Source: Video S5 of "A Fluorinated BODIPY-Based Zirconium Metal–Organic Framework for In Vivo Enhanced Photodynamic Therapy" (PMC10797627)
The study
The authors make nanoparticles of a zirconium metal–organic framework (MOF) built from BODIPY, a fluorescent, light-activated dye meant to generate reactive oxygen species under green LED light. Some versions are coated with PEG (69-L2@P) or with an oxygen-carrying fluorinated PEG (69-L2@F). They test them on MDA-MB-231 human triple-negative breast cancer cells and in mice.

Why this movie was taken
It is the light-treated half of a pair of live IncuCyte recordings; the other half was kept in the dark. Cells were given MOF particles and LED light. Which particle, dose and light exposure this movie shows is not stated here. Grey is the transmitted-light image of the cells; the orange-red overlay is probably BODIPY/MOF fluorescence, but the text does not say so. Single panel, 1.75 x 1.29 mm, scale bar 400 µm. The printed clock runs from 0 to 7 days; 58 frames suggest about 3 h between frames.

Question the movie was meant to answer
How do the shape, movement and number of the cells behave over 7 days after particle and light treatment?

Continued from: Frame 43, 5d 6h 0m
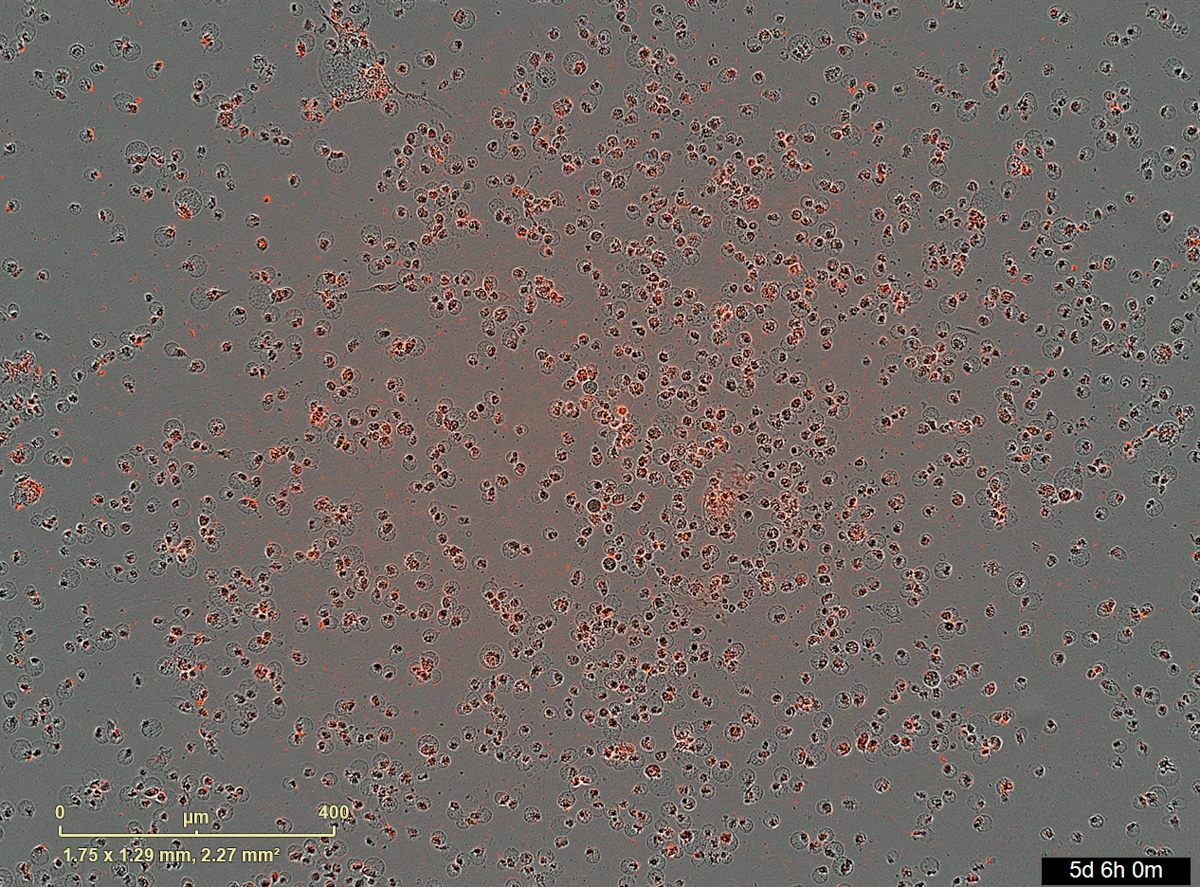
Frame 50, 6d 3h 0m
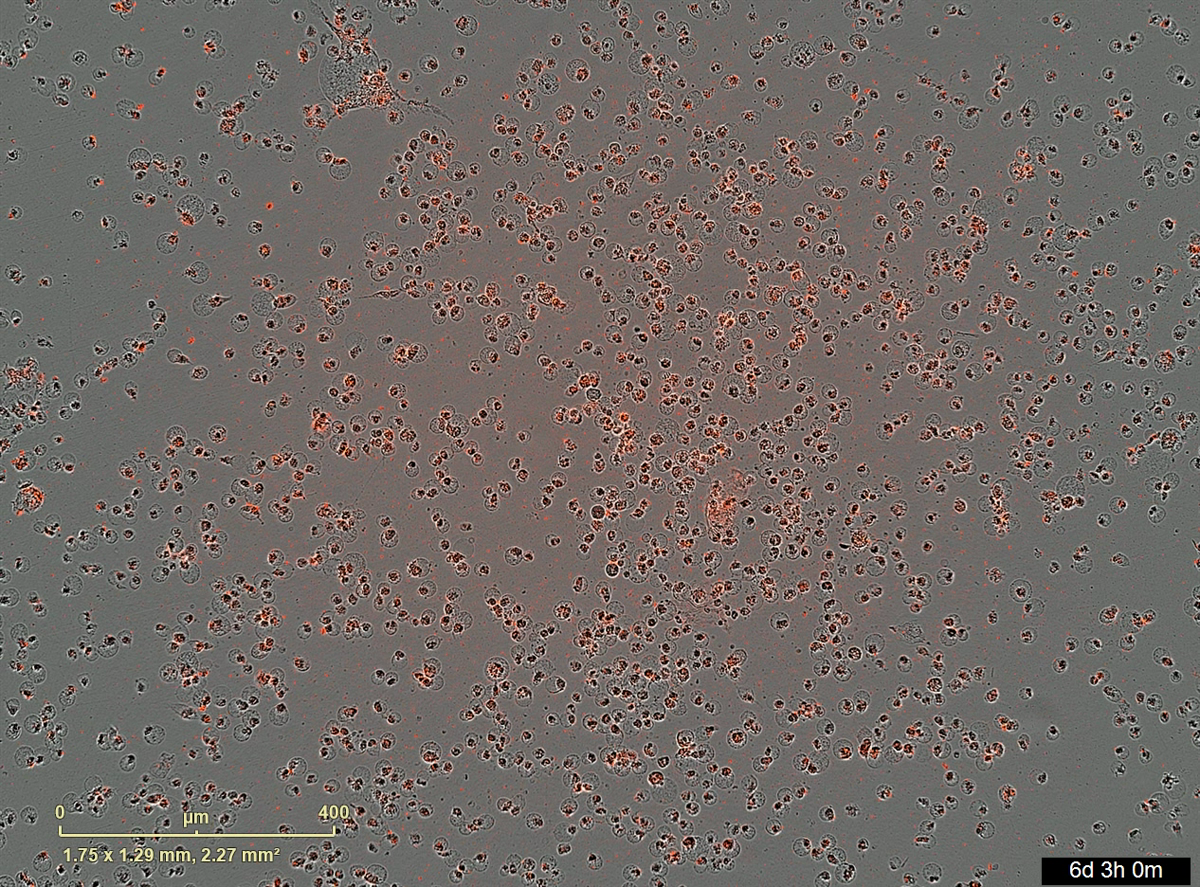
The MDA-MB-231 population remains in its dead end-state for another 21 hours. The corpses keep their balloons, MOF-bearing granules and mutual arrangement, and the collapsed giant cell and tailed body move only with the field.

About five days have passed since the collapse. At this line's usual doubling time of one to one and a half days, even one freely dividing survivor could by now have produced roughly ten to thirty cells. No such colony is visible, so any survivors here are probably arrested or dying, although descendants could have crawled out of view.

One round cell near the centre stays pale and coarsely textured, probably leaky, and the lower-right former migrant stays round and granular, so it shows no sign of the crawling it did on days 2 and 3. The other round cell near the centre is still smooth and dark, neither spreading nor dividing, which extends its apparent arrest or death. The thin rod on the right still turns without reshaping.

The compact fibrous aggregate now holds its place among the corpses. Having jumped earlier and then stopped, it behaves like loose material that has resettled, again favouring fluid transport over steady cell traction.

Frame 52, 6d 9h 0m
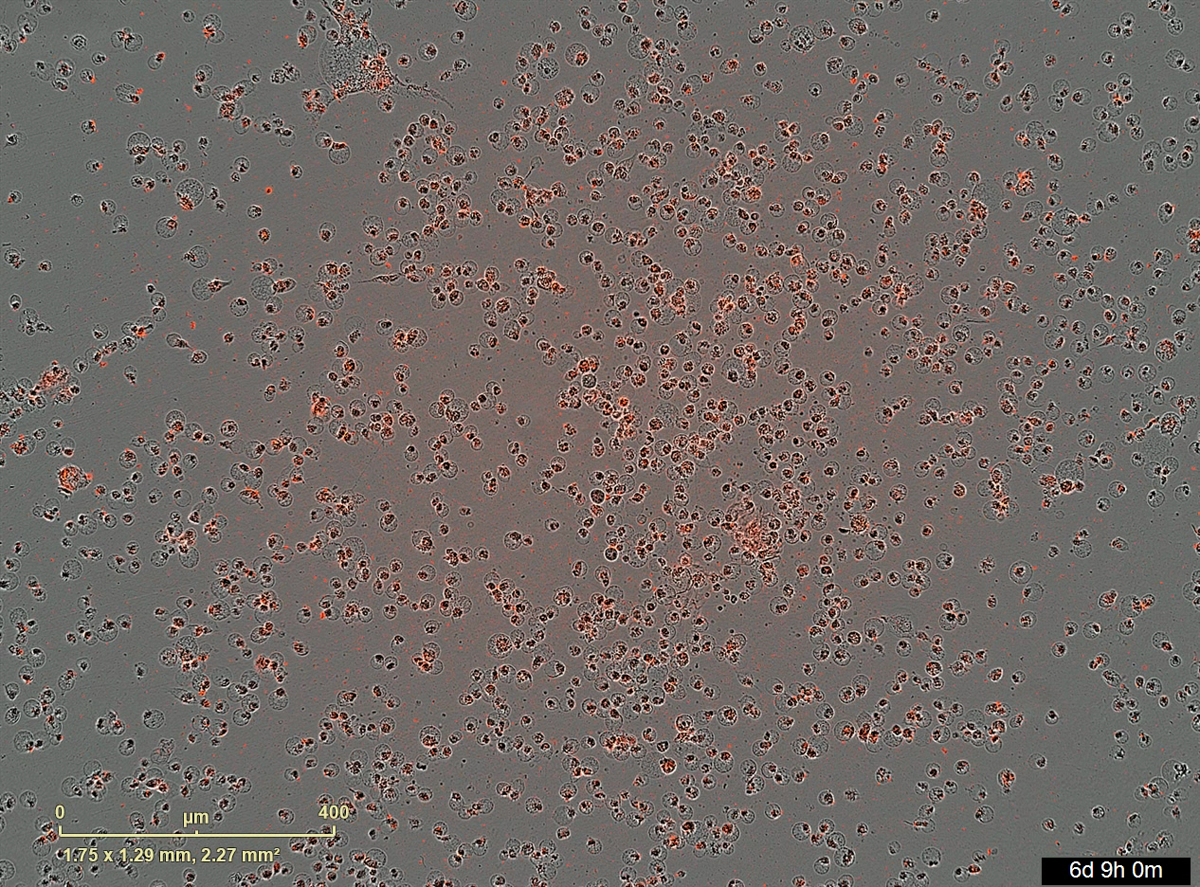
The MDA-MB-231 population stays dead for these 6 hours, while a few loosely held masses are moved among the fixed corpses. Between 6d 3h and 6d 6h, the compact fibrous aggregate shifts about 80 µm relative to the remnants. A compact, signal-rich clump near the left edge moves roughly 60 µm inward at the same time, and both then almost stop. Two distant objects starting and stopping together fit a brief fluid movement or plate disturbance much better than traction by separate survivors. The aggregate had therefore only rested after its earlier jump, and had not become firmly attached.

The balloons, MOF-bearing granules and collapsed giant cell keep their mutual arrangement, so most corpses still grip the plastic or residual matrix strongly enough to resist that disturbance. The tailed body left of centre also moves only with the field. Of the two round cells near the centre, one remains pale and coarse and the other smooth and dark; neither spreads nor divides. No colony or convincing crawling appears, so there is still no recovery.

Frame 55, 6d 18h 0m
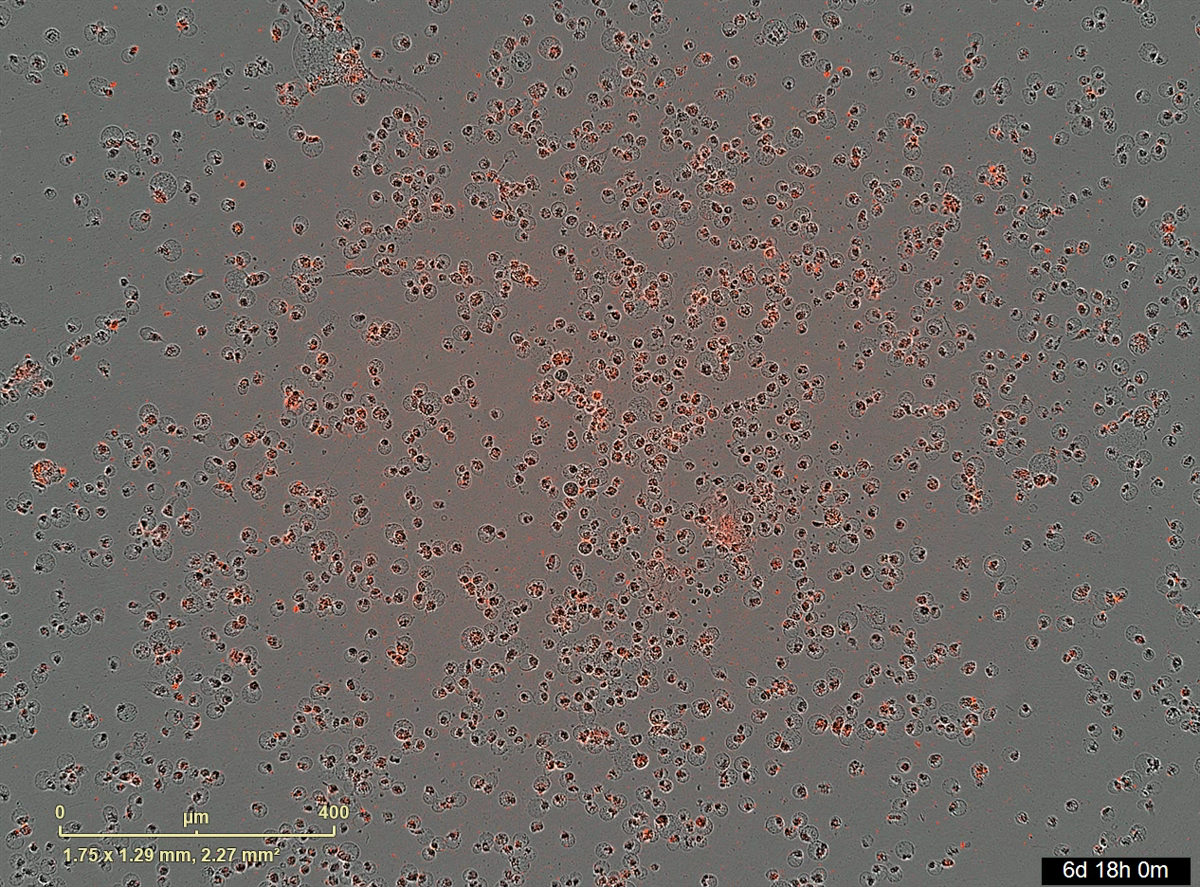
The MDA-MB-231 population stays dead for these 9 hours. The balloons, MOF-bearing granules and collapsed giant cell keep their mutual arrangement and move only with the field. The fibrous aggregate and the signal-rich clump near the left edge also nearly hold their places among the corpses, so their earlier shift was a brief disturbance rather than steady pulling by living cells.

The thin rod on the right is the one clear mover. It lies nearly sideways until 6d 12h, stands almost upright by 6d 15h and is oblique by 6d 18h, yet stays within roughly 20 µm of its expected place. It stays straight and evenly wide, about 35 µm long and only some 4 µm across, whereas a crawling cell would be expected to travel or reshape its ends as it turned. A stiff fibre, perhaps tethered at one point, is therefore likelier than a survivor.

The two round cells near the centre, one coarse and faded and one still dark, neither spread nor divide, and no colony appears.

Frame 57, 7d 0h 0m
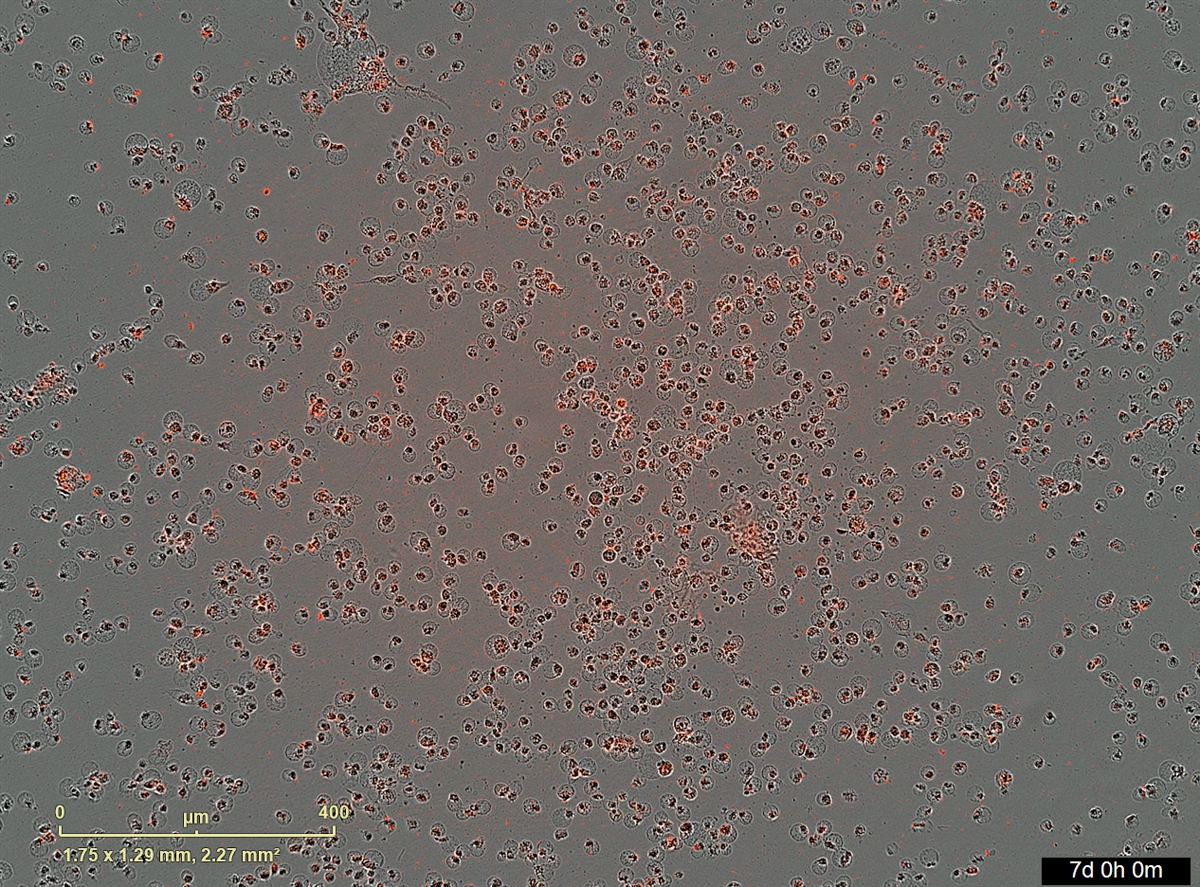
The MDA-MB-231 population ends the week dead. During these last 6 hours the balloons, MOF-bearing granules, collapsed giant cell, fibrous aggregate and left-edge clump keep their mutual arrangement and move only with the field. Presumed MOF signal above background is still on the remnants, at about 70% of its peak on days 3–4; slow loss of particles or dye, or bleaching, could explain the decline. Near the centre, one round cell is coarse and misshapen and the other still dark; neither spreads nor divides. The thin rod on the right swings from oblique to nearly upright and back without reshaping, as a tethered fibre would.

Across the week, cells first took up or bound MOF while still crawling, then rounded and ballooned nearly together between 24 and 27 h. A few re-spread or crawled for up to two more days, then swelled or rounded, and founded no colony. Membrane damage by reactive oxygen species fits this lytic-looking death. In the paired dark recording, cells show no such collapse at 27 h and many are still spread at 7 days, which supports light as the trigger, provided that particle and dose were matched. Because corpses stay attached, object counts alone would understate the killing.

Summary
MDA-MB-231 cells use integrin adhesions and actomyosin to spread and crawl. BODIPY-MOF on or inside them should make short-lived reactive oxygen species under light. From 0 to 24 h the cells kept changing shape and place and came to cover about a quarter more of the plastic, while granular, presumed MOF signal became cell-associated by about 6–9 h, fitting binding and endocytosis. Between 24 and 27 h most cells rounded, and many raised a pale balloon beside a dark granular body, probably as the plasma membrane failed and water entered; a diffuse signal rose around them. Stragglers followed until about 42 h, including the giant flat cell, and some dark round cells turned granular later still. Three followed cells stayed alive for longer: one crawled, stretched and rounded among the corpses until about 75 h, one crept about 65 µm as a spindle, and one re-spread at 54 h and stayed spread to 72 h. By 78 h the re-spread cell had rounded and blistered, the spindle had probably become a ballooned corpse, and the crawler had rounded for good. None founded a visible colony. From about 78 h to 7 days most corpses stayed fixed with their presumed MOF signal, while fluid or plate disturbance probably moved the fibrous aggregates and a few loose bodies.

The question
The movie answers this clearly for shape and movement, and partly for number. Spread, motile cells (0d 0h to 1d 0h), probably still increasing, became round and ballooned by 1d 3h. Crawling had stopped in nearly all cells by 1d 18h, apart from a few transient survivors that lasted to about 3d 3h. I see no recovery from 3d 6h to 7d 0h. Object density never fell obviously, because corpses stayed attached, so living cell number collapsed but cannot be counted without a viability marker. The synchrony suggests a light trigger near 24 h, although this movie's exposure time is not stated. In the paired dark recording cells also carry presumed MOF signal, yet show no collapse at 27 h and many are still spread at 7 days. That favours light damage over particle toxicity, provided that particle and dose were the same.

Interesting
1. Ballooning at 24–27 h suggests lytic death rather than classical apoptosis. I am fairly confident of the swelling, but not of the pathway. Propidium iodide and LDH release, gasdermin-E cleavage, and caspase, RIPK1 or ferroptosis inhibitors could separate pyroptosis, necroptosis and ferroptosis.

2. Most corpses held their arrangement for over five days, even when loose aggregates jumped about 80–190 µm or more. The retention is clear; its cause is a guess. Photo-oxidation may have cross-linked proteins, or residual adhesions and matrix may suffice. Controlled shear or trypsin, singlet-oxygen quenchers, protein cross-link assays and a comparison with cells killed without light would test this.

3. Some cells kept or recovered adhesion and motility for one to two days after the collapse, then rounded or swelled without dividing visibly. One had been round for at least nine hours before re-spreading, so a round, dark cell is not necessarily dead. Low MOF dose or strong antioxidant defence may have delayed death rather than prevented it. Confidence is good for the re-spreading cell and moderate for the others, since 3 h gaps limit tracking. Faster imaging with per-cell MOF load, a viability dye, EdU and γH2AX staining, and clonogenic assays would test it.

